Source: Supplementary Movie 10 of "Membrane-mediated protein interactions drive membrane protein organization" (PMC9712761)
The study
The authors use high-speed atomic force microscopy (HS-AFM) to watch unlabelled molecules of the E. coli water channel Aquaporin-Z (AqpZ) in supported lipid bilayers of defined thickness, and ask how the membrane affects their assembly and oligomerization. Protein-packed 2D arrays are adsorbed to mica, then lipid vesicles are added, which form a continuous fluid bilayer around the arrays.

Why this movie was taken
It is one of two regions filmed at array edges with the W14A mutant (a single change at the interface between the protomers of the tetramer) in C20 lipid, the thickest bilayer tested. There is no fluorescence: the false colour shows height, brighter being higher. Array-bound AqpZ appears as bright particles and the surrounding bilayer is dark; molecules diffusing too fast to be resolved can appear as transient streaks in scan lines. Single panel, 1 frame/s, clock in seconds at top left (0 to 89 s), scale bar 20 nm. Room temperature.

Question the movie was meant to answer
What forms do the AqpZ particles along the array edges take, and do they change over time?

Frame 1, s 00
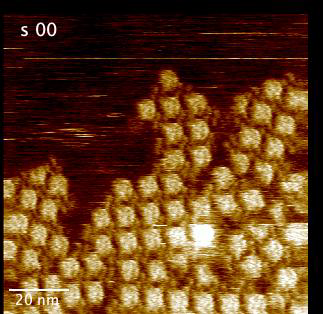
AqpZ is a homotetramer: four protomers pack side by side in the membrane, each with its own water pore, so the tetramer depends on helix contacts between neighbours. W14A alters one of those contacts and may weaken the assembly. The C20 bilayer adds a second stress, because lipid thicker than the protein's hydrophobic belt must deform around it, a cost that protein-protein packing can reduce. The experiment asks whether tetramers at array edges, with fewer neighbours and more lipid contact, stay whole.

At the start, most particles are compact, squarish and about 6-7 nm across, spaced roughly 8-9 nm apart, as expected for intact tetramers. They form fairly regular rows in the centre, while a narrow finger of array ending in a single particle projects into the bilayer. Packing is looser on the right, where some particles look incomplete: one is a narrow bar, another is wedge-shaped and another is L-shaped. These are candidate dimers or trimers, but one scan cannot exclude tilt, motion during scanning or poor tip tracking. The saturated blocks are too tall to assign an oligomeric state. Short streaks in the bilayer probably come from unbound AqpZ diffusing too fast to resolve, so the edges may be able to exchange molecules.

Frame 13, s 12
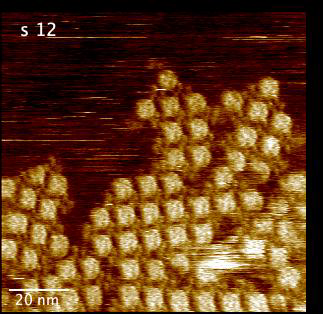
The array edge is exchanging AqpZ molecules within seconds while the packed interior holds. On the right-hand edge, the small incomplete particle of the first scan is already lost from view by 1 s. A full-sized particle, probably a tetramer, occupies that place from 3 s onward. Its arrival from the bilayer fits better than regrowth from protomers, though neither was resolved. Between 6 and 7 s the outermost particle on that side disappears and does not return, as expected where few neighbours hold a molecule. The central finger, which is just as exposed, keeps all its particles.

Several incomplete shapes persist across scans, including the wedge and, until 10 s, the L-shape, so a one-scan artefact is less likely; they could be dimers or trimers. A neighbour of the wedge has narrowed to an oblique bar, whereas the original narrow bar keeps changing outline, suggesting motion.

At 12 s, an ordinary tetramer-sized particle occupies the central saturated block's site, so that block was probably mobile material on top of it.

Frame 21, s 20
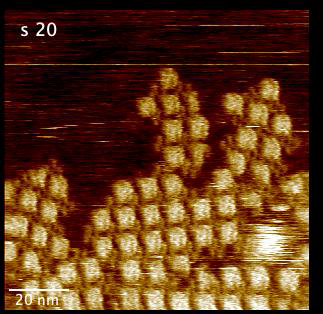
AqpZ particles in the finger, intact until now, are changing in place, as expected if mutant tetramers can come apart at an exposed edge. At the finger's base, on the side facing the right-hand cluster, a squarish particle is briefly capped by tall material at 14 s, is narrower and lower by 15 s, and stays so through 20 s. Two places above it, another keeps roughly full width until 19 s, then at 20 s shows only its inner half. Neighbours in the same scan lines stay whole, arguing against poor tip tracking. The first could be a dimer or trimer; the second rests on one scan. Probably W14A loosened the protomer interface, though a knock from the tall material, or exchange for a smaller oligomer, is possible.

The loosely packed right side also rearranges, so the earlier "interior holds" applies only to the ordered rows. A tetramer-sized particle fills a vacancy by 15 s as an adjacent one vanishes, possibly the same molecule shifting. Tall, mobile material wanders there, obscuring identities.

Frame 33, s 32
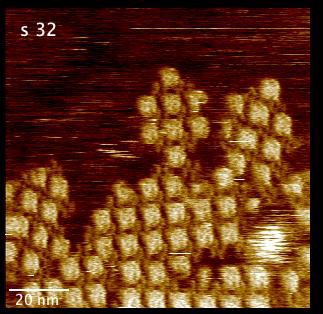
The AqpZ edge is both losing and gaining material, in steps often smaller than a whole tetramer. The narrowed particle at the finger's base shrinks to a thin bar by 26-28 s and is gone by 30 s, as expected if a destabilised W14A tetramer loses protomers piecemeal. On the left shoulder of the ordered rows, an exposed squarish particle has lost a corner by 23 s and stays wedge-shaped, probably a trimer. A particle in the right-hand cluster also narrows by 30 s.

Growth occurs too. A nearly full-sized particle docks on the finger's left flank by 26 s and stays. The half-width particle near the tip, still partial at 23 s, widens from 24 s into a wedge or L-shape but not a full square, so that change was real and only partly reversed, through protomer rebinding or replacement. Small particles in vacancies beside the right-hand cluster (29-30 s) and above the rows (32 s) could be subtetrameric pieces. Most interior tetramers keep their square shape, consistent with neighbours stabilising them.

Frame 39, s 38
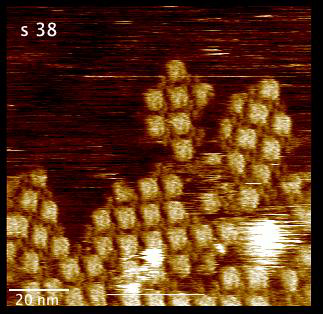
The finger's AqpZ particles have become a small mobile island, held together by their own contacts while their link to the array gives way. During the 33 s scan all eight swing round together, by roughly 30° in all, the base moving toward the right-hand cluster. The island is still turned at 35 s, is back by 36 s, and settles about 3 nm from its old place. Fixed neighbours rule out stage drift, though a push from the tip is possible. The earlier loss at the finger's base probably loosened its hold.

Between 34 and 35 s, while still turned, the island drops the full-sized particle on its lower right flank, so it swings back as seven. The particle above stays incomplete throughout, supporting a real subtetrameric form, probably a trimer. The wedge on the left shoulder also persists.

The left cluster loses an exposed particle by 37 s. At 38 s the tetramer linking the ordered rows to the right-hand cluster disappears from its site, tetramers at the right end of the rows are displaced, and streaks cross the gap toward the island, so molecules there are probably moving during the scan. Tall mobile material hides part of the lower rows.

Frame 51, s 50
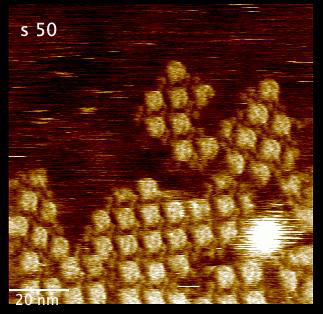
AqpZ now re-knits part of its edge while exposed particles elsewhere are lost, some in steps. By 39-40 s the displaced tetramers at the right end of the rows are back in lattice sites. The linking site that emptied at 38 s holds only a low, partial particle, and a half-width bar, perhaps a dimer, ends the neighbouring row. At 39 s a full-sized particle, probably a tetramer, docks at the island's base. It arrives one scan after the linking tetramer vanished about 13 nm away, so it may be the same molecule relocated. The island does not swing again in the scans that follow, so this contact may help anchor it.

In the left cluster, a tetramer-sized particle fills the site emptied by 37 s for one scan only, at 45 s. The ordered rows lose the right-hand particle of their outermost row between 46 and 47 s, apparently in one step. The left-shoulder wedge, a probable trimer for over 20 s, shrinks at 50 s to a low remnant, possibly a dimer, though only one scan shows it. In the right-hand cluster, the narrow upper-left particle is gone by 48 s, while a partial one appears on the outer flank from 45 s.

Tall material clears from the lower rows by 46 s, revealing square tetramers beneath. Beside the nearby vacancy, however, one particle has lost a corner, suggesting that internal gaps also destabilise W14A.

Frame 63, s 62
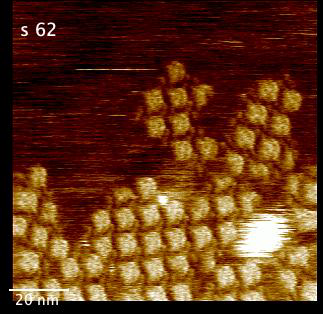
The exposed AqpZ edge exchanges both fragments and whole particles while most tetramers inside the ordered rows hold. In the left cluster, a low, partial particle at the tip is lost at 51 s, and a tetramer-sized one occupies the site from 53 s and stays, so a whole molecule replaced a fragment. In the right-hand cluster, the small inner-flank particle is gone at 53 s, and in that scan a similar one sits one lattice site higher, remaining until 60 s. This is probably one subtetrameric piece hopping, though separate loss and binding is possible. Beside that cluster's top particle, a tetramer-sized one binds at 54 s, is absent at 55 s and is back from 56 s, so its hold is weak. The particle at the cluster's base narrows and loses height from 52 s, probably by shedding protomers.

At the right end of the ordered rows, the half-width bar broadens at 53 s into an L-shape and stays so, as if a dimer gained a protomer or was replaced by a trimer. The left-shoulder remnant stays small, supporting a stable dimer-like form. The island keeps all eight particles and does not swing; its incomplete member has not recovered.

In the internal vacancy, a small, low particle recurs from 52 s, possibly another partial oligomer. Streaks thicken between island and rows, suggesting mobile AqpZ there.

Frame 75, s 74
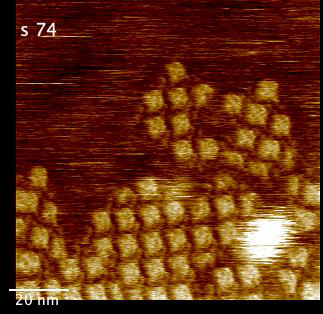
The AqpZ edge goes on trading whole particles with the bilayer while exposed tetramers are whittled down. In the right-hand cluster, the tetramer-sized particle beside the top one, in place from 56 s, is gone by 66 s, so a full-sized molecule with few neighbours holds on only briefly. At 70 s another tetramer-sized particle occupies the cluster's upper-left site, facing the island, where the small piece had sat until 60 s, and stays. It could be new or the same molecule rebinding, since the passage through the bilayer was not resolved.

Stepwise loss continues too. A squarish particle on the left cluster's inner edge narrows to a bar by 68 s and remains so, probably a dimer. At 74 s the particle linking the right-hand cluster to the island's base is reduced to an oblique bar, although only this scan shows it clearly.

The partial oligomer in the internal vacancy looks broader, but still incomplete. Streaks beside the outermost row's surviving tetramer suggest AqpZ briefly sampling the vacated site. The island and most interior tetramers hold.

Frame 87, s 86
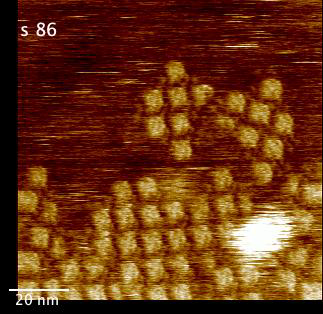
AqpZ leaves and refills edge sites in both fragments and whole tetramers, and the island loses its base contact. At 75 s the partial particles at the right-hand cluster's base and outer flank vanish in the same scan, and at 78 s the left-shoulder remnant goes too, so probable dimers and trimers do leave. The oblique bar linking that cluster to the island's base is gone by 79 s, as streaks cross its place. At 80 s low pieces appear on the cluster's inner flank and at its base, while the low piece linking the rows to the cluster vanishes. Fragments may be hopping between sites, but which went where is unresolved.

At 83 s the tetramer-sized particle at the island's base is gone, and in that scan a tetramer-sized one occupies the linking site on the rows, about 13 nm away. This reverses the exchange of 38-39 s, so one molecule may have moved back. The remaining seven have not swung by 86 s, so that contact may matter less than I suggested.

At 85 s a full-sized particle fills the empty left-shoulder site in one step, which fits docking of a whole tetramer. The cluster's base particle, low from 80 s, is nearly tetramer-sized at 86 s, through protomer addition or replacement. The L-shape at the right end of the rows is a half-width bar again at 86 s. The internal vacancy's partial oligomer fades at 86 s, in one scan only.

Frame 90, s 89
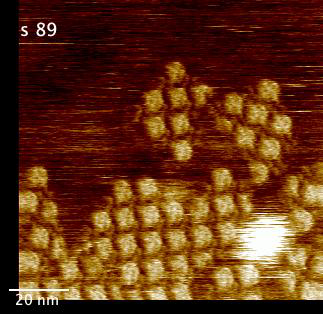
The AqpZ edge ends the movie as a mix of full-sized and partial particles, still changing within seconds. At the right-hand cluster's base, the particle that looked nearly tetramer-sized at 86 s is wedge-shaped by 88 s and still reduced at 89 s. Its regrowth was therefore brief, whether it shed a protomer again or was tilted or moving during the scan.

The internal vacancy's partial oligomer reappears at 87 s and stays incomplete, with a changing outline, so its fading at 86 s was not a lasting loss; it is probably loosely held. A half-width bar at the right end of the ordered rows persists in every scan, consistent with a dimer. The small piece on the cluster's inner flank also stays.

The two newly docked, tetramer-sized particles on the outermost row hold, while streaks in the gap between them suggest AqpZ visiting without binding. The seven-particle island still does not swing without its base particle, so that contact was not its essential anchor. Most interior tetramers remain intact, consistent with neighbours stabilising W14A.

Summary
AqpZ tetramers are held together by protomer contacts and, within an array, by neighbouring tetramers. W14A alters the first; thick C20 lipid probably adds strain where protein faces bilayer. Most interior tetramers stayed square from 0 to 89 s, while the edges exchanged material within seconds. Whole-sized particles left (6-7, 34-35, 46-47 s) and arrived (26, 53, 70, 85 s); one came, left and returned at 54-56 s.

Others changed in steps. The finger-base particle narrowed by 15 s, became a thin bar by 26-28 s and was gone by 30 s. The left-shoulder particle lost a corner by 23 s, was a low remnant from 50 s and left at 78 s; a full-sized particle took the site at 85 s.

Having lost its base contact, the finger swung about 30° as an island at 33-35 s, dropped one of its eight particles while turned, swung back by 36 s and then stayed put. At the end, full-sized and probable partial oligomers shared the edge. These changes fit a weakened tetramer stabilised by neighbours. In the study's high-magnification movie with no mutation stated, edge molecules came and went whole over 43 s, without bars or wedges at tetramer sites. That comparison supports a W14A effect, but magnification differs and its lipid is not given, so the bilayer's share is not isolated.

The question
The movie answers this partly. Edge AqpZ takes several forms: squarish particles, probably tetramers; corner-less wedges or L-shapes, probably trimers; and narrow bars or low remnants, probably dimers. They do change: the finger-base particle shrinks through 15, 26-28 and 30 s, and the left-shoulder one goes from square to wedge to remnant to empty. Change runs both ways at the right end of the ordered rows, where a half-width bar became an L-shape at 53 s and was a bar again from 86 s. Persistence over many scans, beside intact neighbours, argues against scan artefacts. Protomers were not counted, however, and dissociation or rebinding was not resolved, so replacement by another oligomer, tilt or motion remain possible. Tall mobile material hides part of the array's right side and briefly capped the finger-base particle just before it narrowed.

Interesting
1. Small, low features lie between the tall particles and fringe the island; they turned with it at 34-35 s, so they belong to the lattice. Similar ones fringe the array in the movie with no mutation stated. They may be flatter faces of inverted tetramers, giving apparently isolated particles hidden neighbours. Confidence: moderate. Test: lattice averaging, or trimming one face with protease.

2. The island swung once, then stayed still even after losing its base particle at 83 s. Something else may restrain it, such as mica adhesion or hidden contacts. The stillness is clear; the cause, including tip force for the swing, is not. Test: vary force and scan direction, or use a different support.

3. Losses and gains are paired at nearby sites. The tetramer linking the rows to the right-hand cluster vanished at 38 s and one docked at the island's base, 13 nm away, at 39 s; at 83 s the reverse happened within one scan. A fragment similarly shifted by one site on the right-hand cluster at 53 s. Released molecules may often rebind locally rather than escape. Confidence: moderate to low, since unseen molecules also fill the bilayer. Test: faster HS-AFM line scanning, crosslinked tetramers, and wild-type in the same lipid.

